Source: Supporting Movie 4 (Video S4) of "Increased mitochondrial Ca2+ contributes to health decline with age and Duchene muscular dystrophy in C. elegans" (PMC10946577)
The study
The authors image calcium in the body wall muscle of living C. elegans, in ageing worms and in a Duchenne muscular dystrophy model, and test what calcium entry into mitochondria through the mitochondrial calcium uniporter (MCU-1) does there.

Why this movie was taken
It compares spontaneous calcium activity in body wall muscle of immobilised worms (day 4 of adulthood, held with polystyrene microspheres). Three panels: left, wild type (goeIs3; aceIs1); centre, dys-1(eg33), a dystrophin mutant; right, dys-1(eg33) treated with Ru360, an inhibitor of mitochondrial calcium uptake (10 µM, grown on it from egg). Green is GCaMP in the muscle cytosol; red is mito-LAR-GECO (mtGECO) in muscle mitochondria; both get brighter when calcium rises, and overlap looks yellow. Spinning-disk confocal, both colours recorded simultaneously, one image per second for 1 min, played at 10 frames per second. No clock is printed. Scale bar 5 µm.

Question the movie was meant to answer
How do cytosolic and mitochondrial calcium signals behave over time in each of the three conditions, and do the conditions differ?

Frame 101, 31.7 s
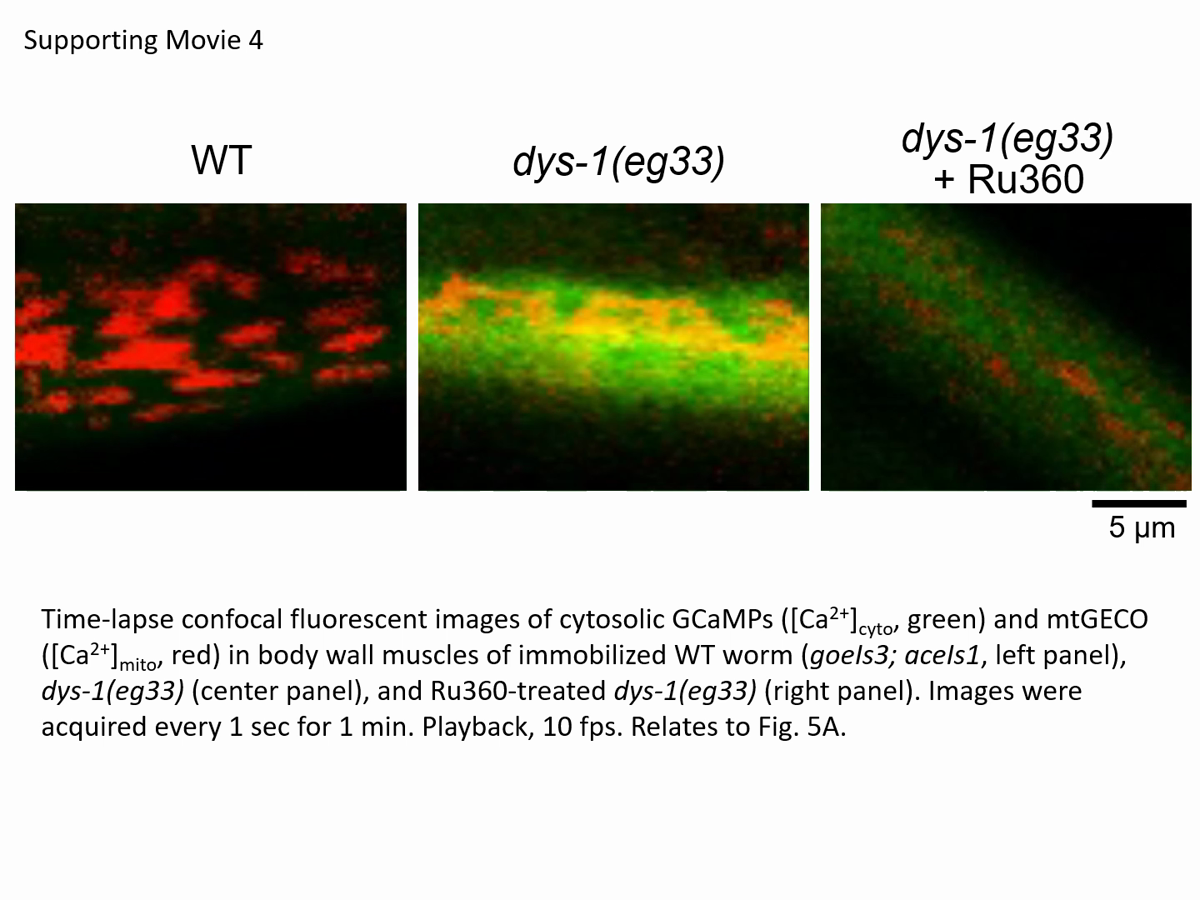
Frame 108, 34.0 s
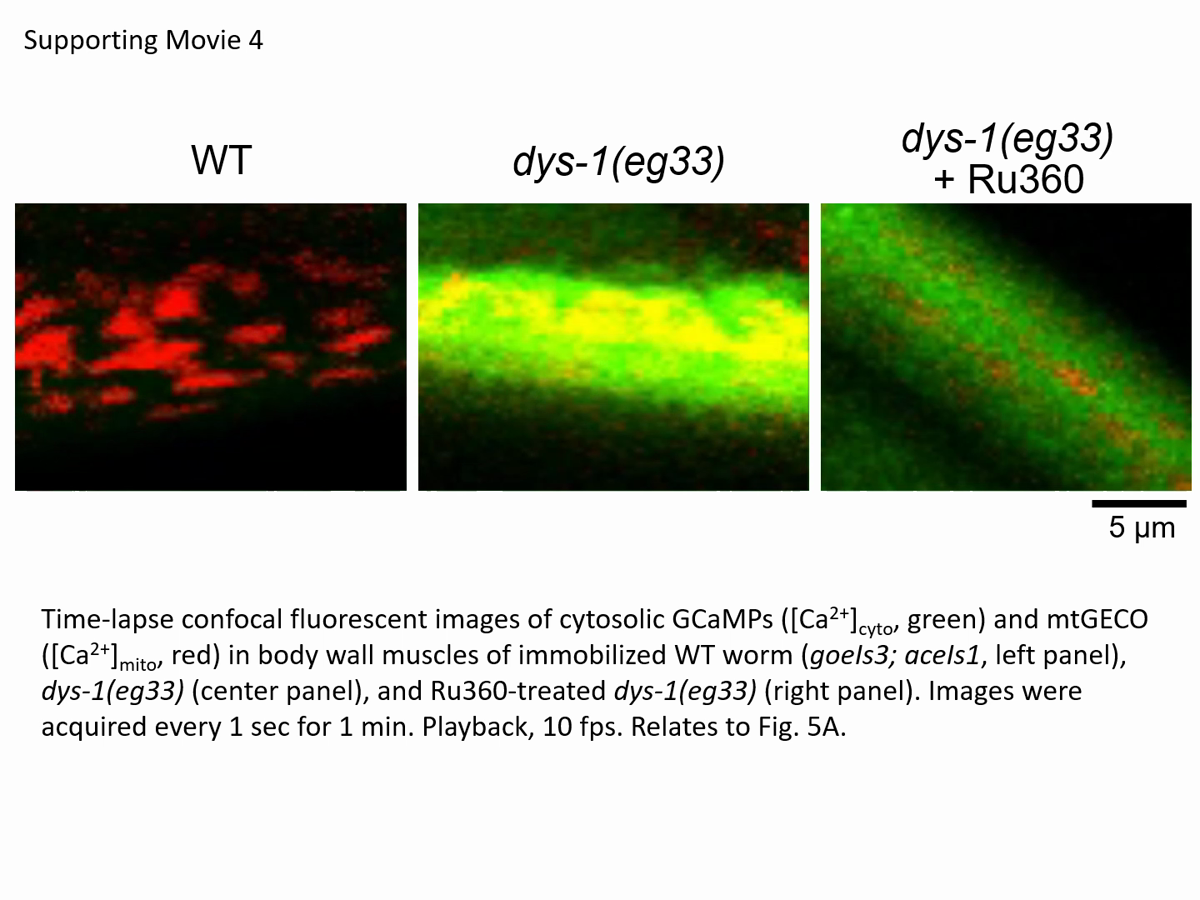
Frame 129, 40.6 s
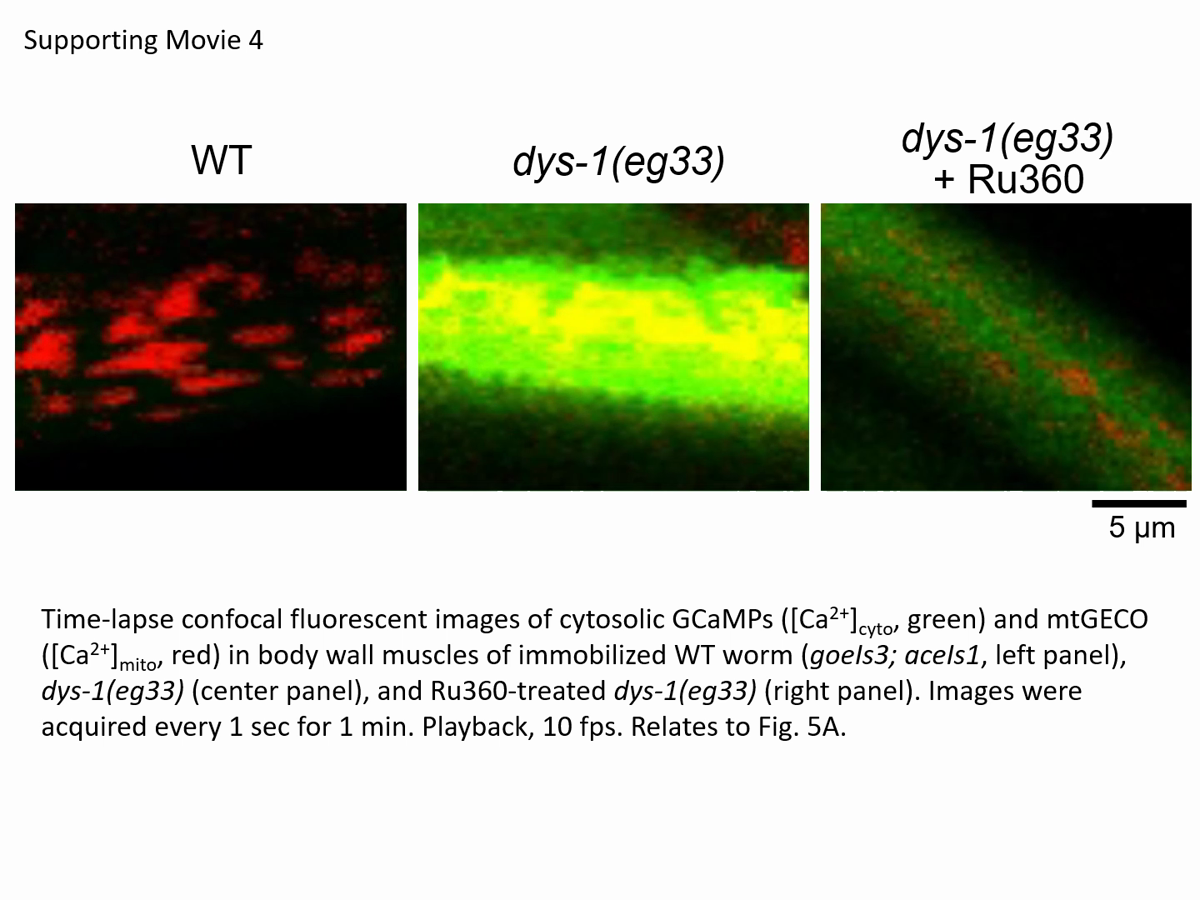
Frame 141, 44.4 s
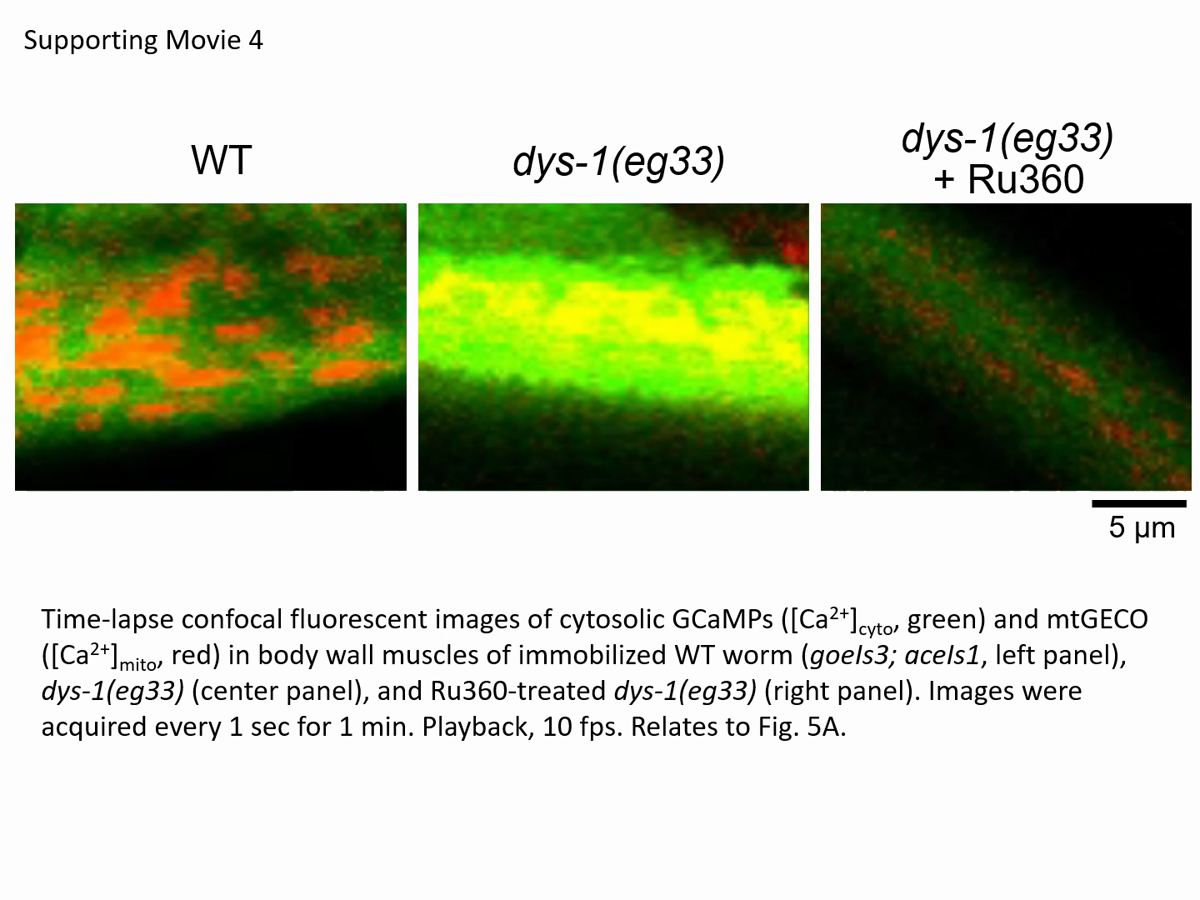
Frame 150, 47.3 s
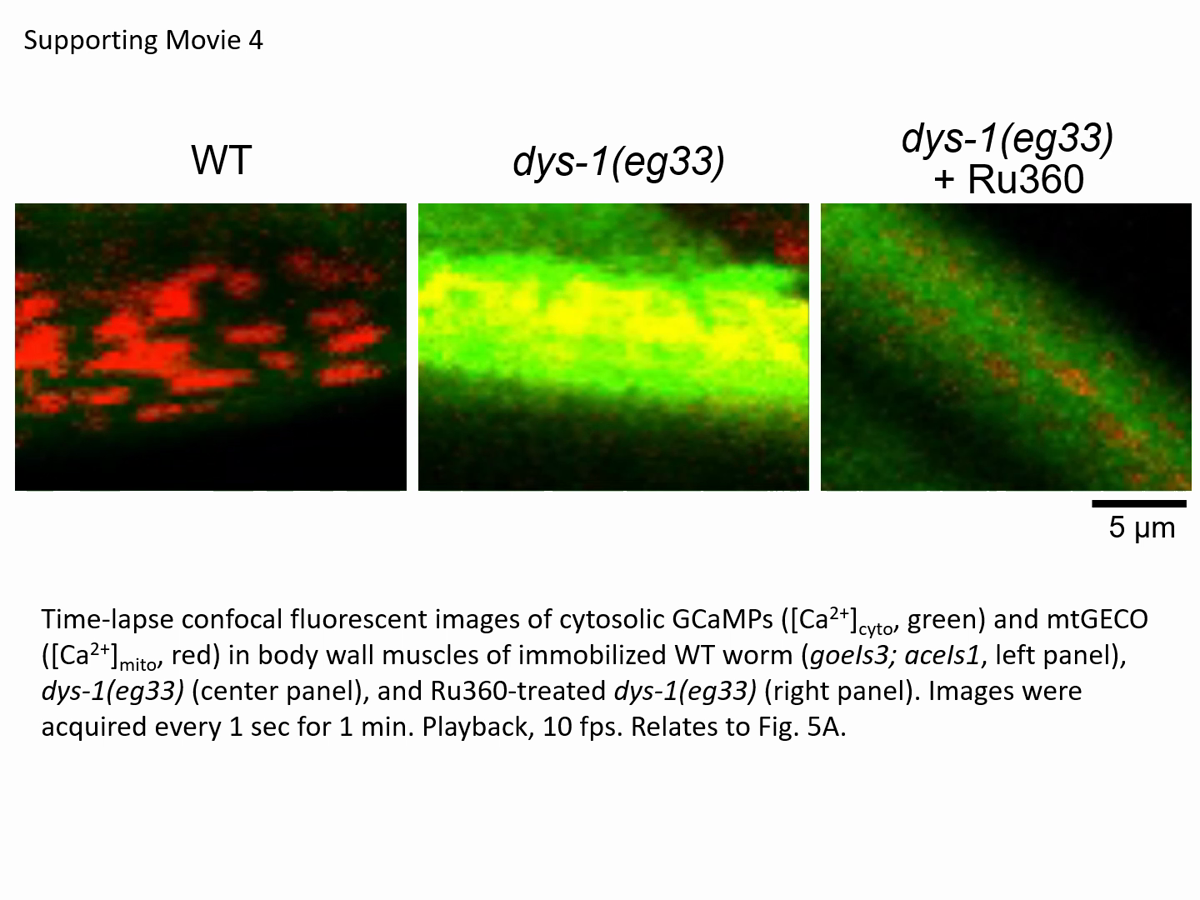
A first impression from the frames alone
One cytosolic calcium rise never clears, and the muscle stays shortened throughout it. Seen: GCaMP starts rising at 31.7 s, builds over several seconds and stays high until the last real image at about 58.7 s, while landmarks along the mitochondrial band draw together by about 12% and stay there. Wild-type transients clear within about 4 s. Ru360-treated dys-1 also lacks dystrophin but declines slowly instead of locking. The cell was quiet for 31 s beforehand, so this looks like a switch from a resting state to a contracture-like one rather than a generally leaky cytosol. Inference: prolonged excitation, runaway sarcoplasmic reticulum release, or ATP-limited SERCA. Prolonged excitation with mislocalised SLO-1 is reported in dystrophin-complex mutants.

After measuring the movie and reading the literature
Dystrophin-mutant worm muscle holds its calcium high
In the one dystrophin-mutant worm muscle cell filmed, calcium rose once and stayed high, with fluctuations, for the remaining 28 seconds while part of the visible cell drew together; the paper already plots this long calcium rise and suggests that it makes the muscle rigid.

What cannot be tested comes first: only one untreated dystrophin-mutant cell was filmed, with one calcium event, and no voltage or store signal. Frequency, ending and cause of such events are out of reach.

Wild-type muscle normally empties its cytosol of calcium within seconds. This cell (1 of 1) does not. It is quiet for about 32 s, green then triples within one image and stays high until the film stops some 28 s later. The display is clipped, with up to 82% of cell pixels at the ceiling, so I used pixels at the lower edge that never clip. They ripple but keep at least 62% of their rise. No clearance is hidden at one image per second. None of the three comparison panels in the other movies shows such a plateau, although none is dys-1. Here the wild-type cell has 3 full transients of 2.5-2.8 s, and the Ru360-treated mutant has 3 peaks on a baseline that stays about a third raised.

The shortening is weaker evidence. Tracking mitochondrial patches gives no axial strain before onset and about -8% (interval about -5 to -11%) later; the method recovers synthetic compressions well. But the change sits mostly in the right half (-10.2 against -3.1%), the fit gives narrowing at onset and no significant widening afterwards. Wild type drifts by +4-5% and the Ru360 cell keeps -3 to -4% while its calcium falls to about a third. So part of the field draws together after the rise; that the whole cell contracts throughout is not shown, and 12% is too high for the field as a whole.

The best reading is a prolonged, fluctuating calcium elevation with probable local contraction. Ripple and stepwise rise suggest repeated excitation, but this is inference; SLO-1 loss, store leak, weak SERCA and low ATP are all untested. 'Locked' and 'switch' go too far: aged wild-type plateaus in Fig S3 end abruptly.

The paper already holds the main point. Fig 5A plots a non-clearing rippling mutant trace, Fig 5B gives 23.0 s against 8.0 and 11.6 s, and the text suggests muscle rigidity. Ru360 outliers at about 22 and 41 s show that long events are not absent with the drug. Figs 2A and 4A show other genotypes clearing, and Fig 6 has no time course. Earlier papers report hypercontraction and poor clearance in dys-1. What is left is an uneven shortening in one cell. Low priority.

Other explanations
1. Frequent repeated excitation fused at 1 Hz (unfused/fused tetanus), no special state. For: stepwise rise and ripple in unclipped pixels; mcu-1 and Ru360 cells summate on a raised baseline. Against: no discrete peaks resolved; ripple in two zones correlates only 0.44. About 0.5, and compatible with the best explanation.
2. Slow clearance after a single release. For: dys-1 is reported to clear calcium poorly. Against: the unclipped signal keeps rising for about 10 s and fluctuates instead of decaying. About 0.2 as the sole cause.
3. Saturation hides full clearances. For: the core is clipped. Against: edge pixels keep >=62% of the rise and the published trace does not return to baseline. Under 0.03.
4. Shortening is largely tilt, defocus, shift or pull by neighbours. For: uneven halves, no significant widening, narrowing at onset; about 20 px translation and falling match; red contrast halves and red follows green, r 0.98-0.996; WT drifts +4-5% without calcium relation; Ru360-treated dys-1 keeps -3 to -4% although calcium falls to 29-36% of its rise. Against: change begins at the rise, exceeds those drifts, and added glow alone creates no strain. About 0.35.
5. Dying or injured cell. No evidence for it; not excluded because the movie ends. About 0.05.

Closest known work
Nearest: PMC10946577 (source, opened): same plateau, FWHM and rigidity inference; only a measurement of shortening is left.
PMC2788698 (opened by passages): dystrophin-complex mutants, dys-1(eg33) included, hypercontract; prolonged muscle excitation attributed to SLO-1 mislocalisation. Passages read use locomotion, localisation and genetics, no single-cell calcium plateau.
PMC12444430 (opened by passages): dys-1 muscle reported to clear calcium poorly in relaxation (citing Hughes 2019, which I could not find or open); brightness of contracted/relaxed muscles, no plateau time course.
PMC8125261 (review, opened by passages): dys-1(eg33) listed as hypercontracted.
PMC8937234 (opened by passages): plateau potentials (>150 ms) in WT muscle, more frequent when EGL-19 loses its PDZ ligand; far shorter, not dys-1.
PMC7936346 (opened by passages): elevated cytosolic calcium in dys-1(eg33).
PMC11383985 (opened, searched words not found): abstract only; lateral tension and buckling in dys-1(eg33).

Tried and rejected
Saturation hiding clearances: rejected using unclipped pixels and Fig 5A. Two-landmark distance: too noisy. Uniform contraction of the whole visible cell: not supported, halves differ and across-axis strain does not show significant widening. Lag of shortening behind calcium: suggested by -1.8% at 33-34 and -8% later, but not firm because the early fit is distorted. WT shortening per transient: not resolvable, 0.3% [-2.3, 3.3]. dys-1 peak width: not measurable, core clipped and event unfinished. First trace script ran out of memory.

